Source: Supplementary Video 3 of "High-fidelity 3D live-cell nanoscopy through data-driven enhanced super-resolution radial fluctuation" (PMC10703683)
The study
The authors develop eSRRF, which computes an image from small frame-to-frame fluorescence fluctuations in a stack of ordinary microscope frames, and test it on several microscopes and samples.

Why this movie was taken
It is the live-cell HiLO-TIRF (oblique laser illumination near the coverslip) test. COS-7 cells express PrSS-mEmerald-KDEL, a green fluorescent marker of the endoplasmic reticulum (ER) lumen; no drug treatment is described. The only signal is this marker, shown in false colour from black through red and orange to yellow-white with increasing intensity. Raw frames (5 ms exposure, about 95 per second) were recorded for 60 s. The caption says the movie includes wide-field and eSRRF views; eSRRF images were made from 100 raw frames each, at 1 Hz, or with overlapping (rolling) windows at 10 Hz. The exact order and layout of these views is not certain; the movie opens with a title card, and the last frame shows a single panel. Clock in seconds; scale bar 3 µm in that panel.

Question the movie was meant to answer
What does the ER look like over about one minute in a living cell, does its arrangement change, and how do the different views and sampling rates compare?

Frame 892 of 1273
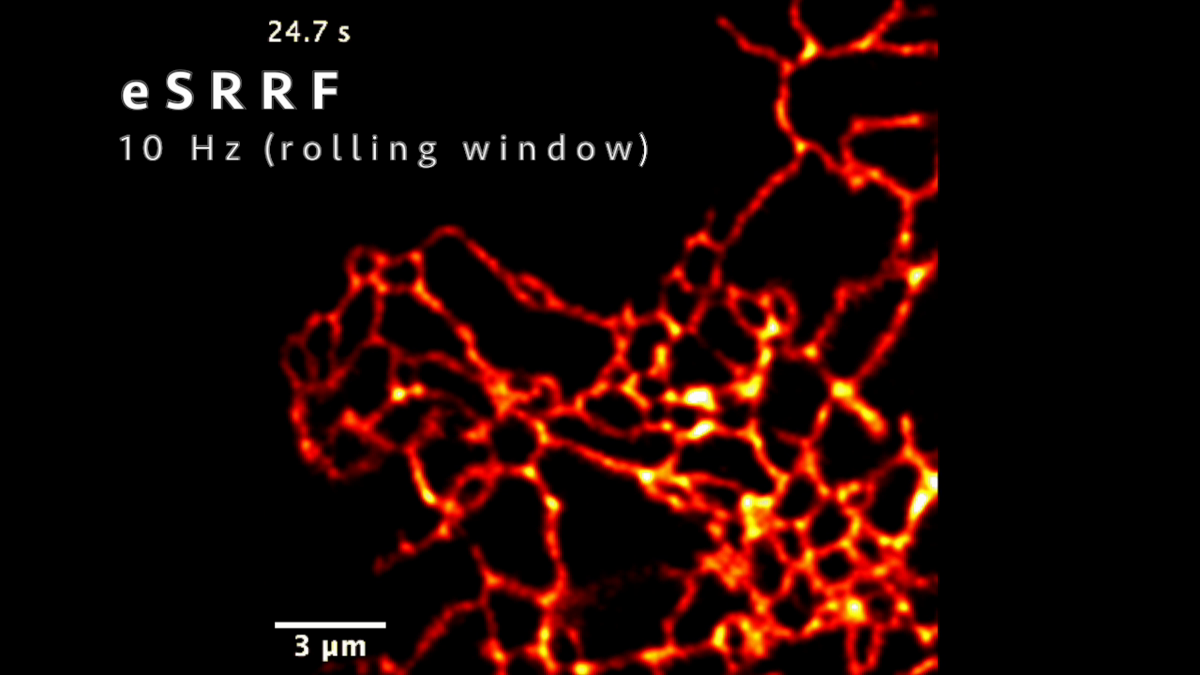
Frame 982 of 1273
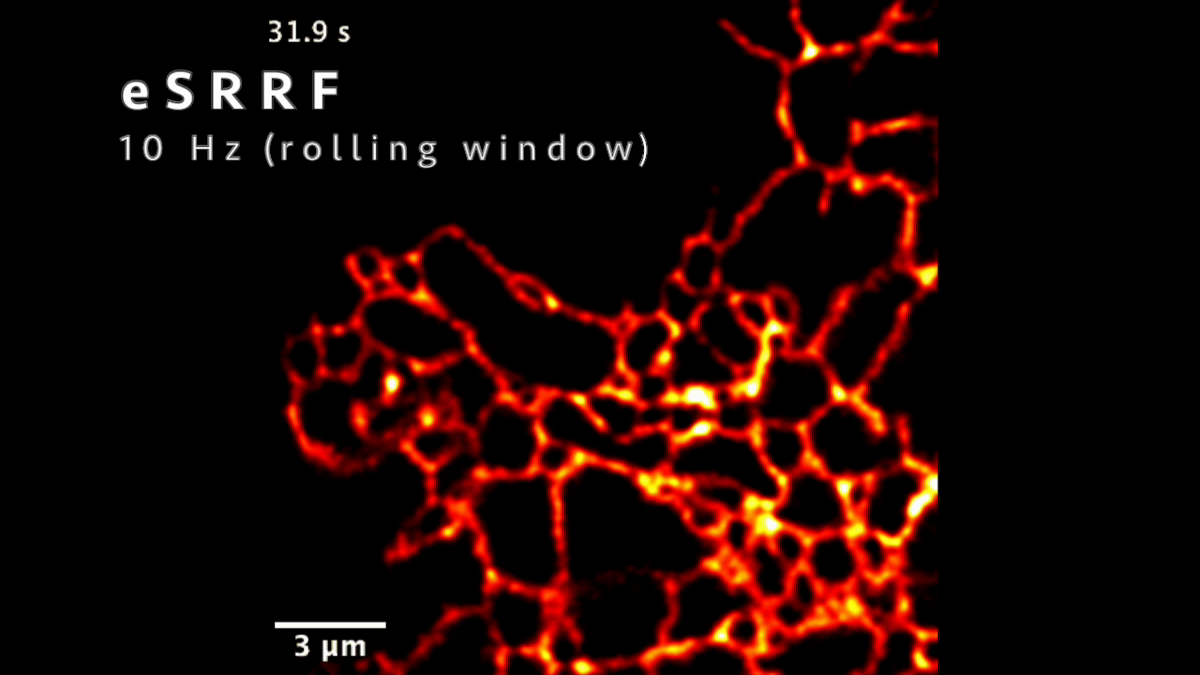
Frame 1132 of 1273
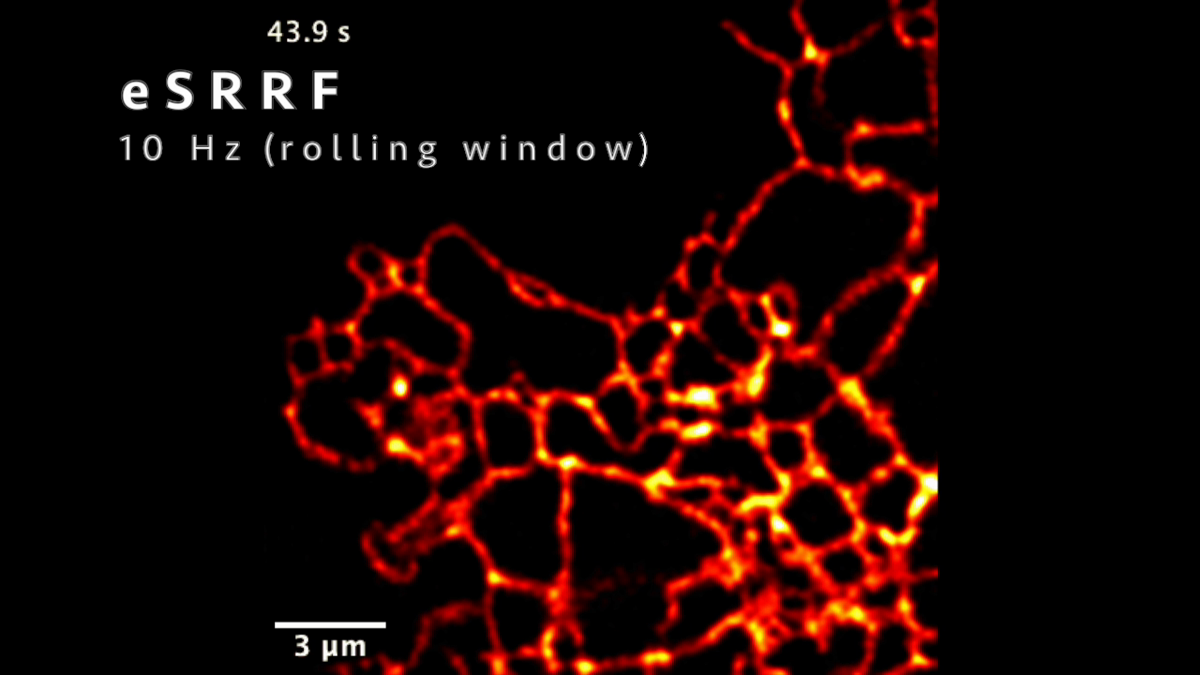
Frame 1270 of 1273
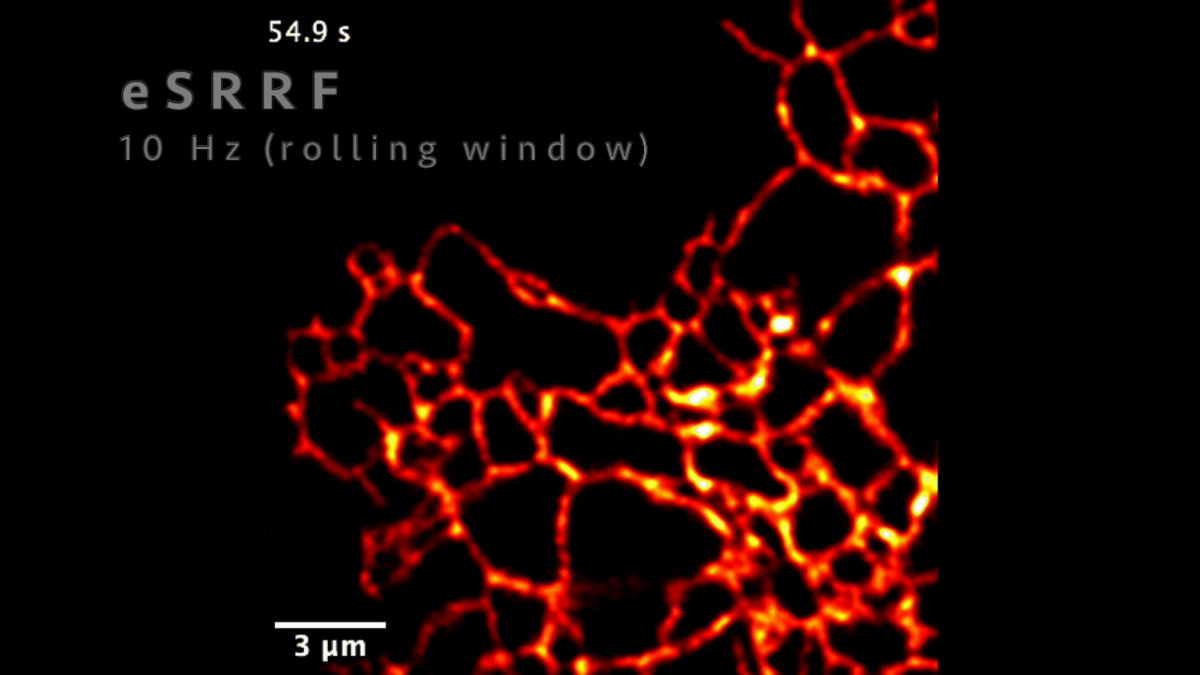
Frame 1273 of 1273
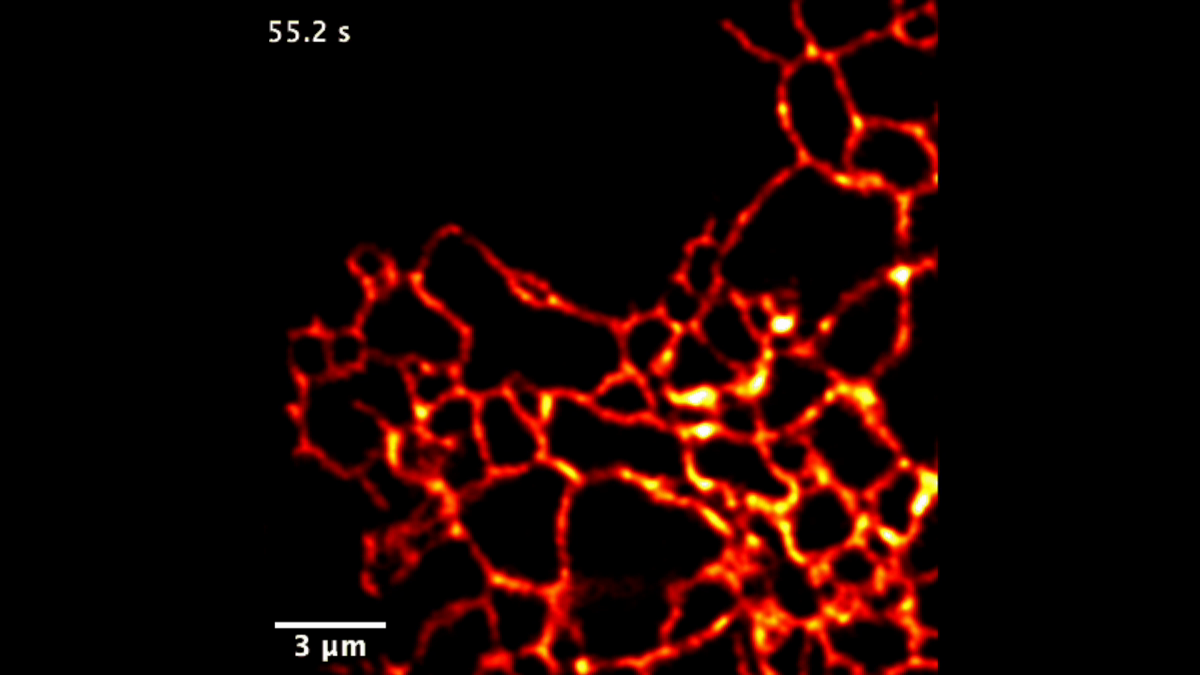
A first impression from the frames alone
Lumen swells at a new junction, then drains before a tubule reroutes. Seen: the junction is moderately bright at 43.9 s and becomes one of the brightest, widest spots when the loop tip arrives near 46 s. It is much weaker by 49.4 s, shortly before the diagonal tubule shifts to the lower patch. The 1 Hz images show the same swelling at 46.0 s. The same area was also bright around 11.5–13 s and 36 s. Inference: joining may have brought together lumen at different pressure, or gathered membrane from shortening tubules, leaving a small reservoir that then spread. Pulsing junctions have been proposed as drivers of ER lumenal flow, which is a further possibility. Several junctions merging below resolution is the simpler alternative.

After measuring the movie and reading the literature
ER junction flares before the loop joins
Once in a 55-second movie of one living cell, a crossing point of its ER network became over half again as bright for about three seconds while the tubules around it lost signal, but this began before, and had faded by the time of, the loop contact that was proposed as its cause.

Counts first: this is one large flare at one junction in one cell, and its cause could not be tested. There is no raw data, no wide-field view at that time, and no membrane or flow marker. One test came out against my own reading: across 848 node-times, tubule motion does not predict flares (rho 0.06), and of 222 with as much motion as this event only 5 rose half as much.

The brightening is real. Signal within 0.94 µm rises 57% between 43-44.4 s and 45.5-47 s and then fades, while the whole field stays level. The bright area grows from 0.045 to 0.26 µm² and shrinks back. The 1 Hz reconstruction shows it too. It is the largest of 11 transients in 55 s. Clipping makes the numbers lower bounds.

The proposed cause fails on timing. The gap between loop tip and opposite tubule is dark (0.02) through 45.3 s, when 80-90% of the rise was over. A faint bridge (at most 0.09) follows near 46.3 s; clear contact comes at 48.7-49.4 s, when the junction has mostly faded, and about 0.8 µm off centre.

What is seen instead is a rearrangement in that same second: a kink 2.2 µm away drops 0.28 µm, its tubule dims from 0.48 to 0.19, a faint strand comes and goes, and two lobes of the junction become one. The surrounding ring loses 373 units as the junction gains 460, one of the strongest losses in the movie (percentile 0.2). The match weakens to -151 for +385 by 46.05 s, and a surrounding box rises 4.6%, so the balance is not closed.

I therefore keep a narrow claim: in this event, signal moved from nearby tubules into the junction and spread out again. Whether tubules piled up below resolution, lumen flowed in, or something moved in depth is inference. Brightness in eSRRF follows wide-field where both exist (r = 0.75, n = 184), and AVG with S=1 was used, so a processing artefact is unlikely.

The paper's figures of this experiment (Fig. 3d, Extended Data Figs. 1 and 7) show network movement, not this flare. The nearest opened paper, PMC11494354, already describes tension-driven junction sliding and ring closure in COS-7. What remains is a single timed example. Video 2 is too slow to test it.

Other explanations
1. Loop joining as cause (first reader), about 5%. For: faint bridge up to 0.09 near 46.3 s, and the blob's left end lies under the tip. Against: 80-90% of the rise precedes it; clear contact about 3.5 s later and 0.8 µm off centre.
2. True swelling or a pulsing junction drawing lumen from neighbours, about 20%. For: neighbours lose signal, rightward bulge, decay, and motion alone does not predict flares. Against: one large event, a geometry change at the same time, no flow or membrane readout.
3. Movement in depth in oblique illumination, about 15%. For: strand appears from nothing; box total +4.6%. Against: ring loses signal as junction gains; field steady.
4. eSRRF artefact, about 5%. AVG, S=1 was used, not variance. Across nodes at 3-12 s, wide-field and eSRRF 2-s changes agree, r = 0.75, n = 184. For the 11-13 s flare wide-field +25%, eSRRF +40% (wide-field times corrected by +0.9 s). Not testable at 46 s.

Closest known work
Nearest: PMC11494354 (opened): COS-7 KDEL-labelled ER as a tension-driven network with junction sliding, neighbour swaps and ring closure. Same: cell type, marker class, rearrangement. Differs: no junction brightness in passages read.
PMC11643642 (opened): models contracting junctions as flow drivers. Same: junction volume change. Differs: simulated, no tracked flare.
PMC6742417 (opened): STED, dynamic lumenal blobs along tubules; cites bulges seen with mEmerald-KDEL. Differs: along tubules, not tied to rerouting.
PMC6314542 (opened): lumen signal roughly follows lumen thickness in COS-7; sub-resolution holes open and close quickly.
PMC8355327 (opened): uneven tension at ER junctions.
Left as new: only one timed example of a junction gaining about half its signal while its surroundings lose signal.

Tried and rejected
Bleaching or display scaling. Rolling-window-only effect (1 Hz agrees). Variance-type nonlinearity. Chance flicker. The 36 s repeat. A general rule that motion makes junctions flare: tested and not supported. Full mass balance: not closed. Corrections to my own work: the 1 Hz curve in a check was drawn about 1.5 s early (true labels), and wide-field times in a check are about 0.9 s early. A check ran out of memory. Not done: a count of all joining events with and without flares.

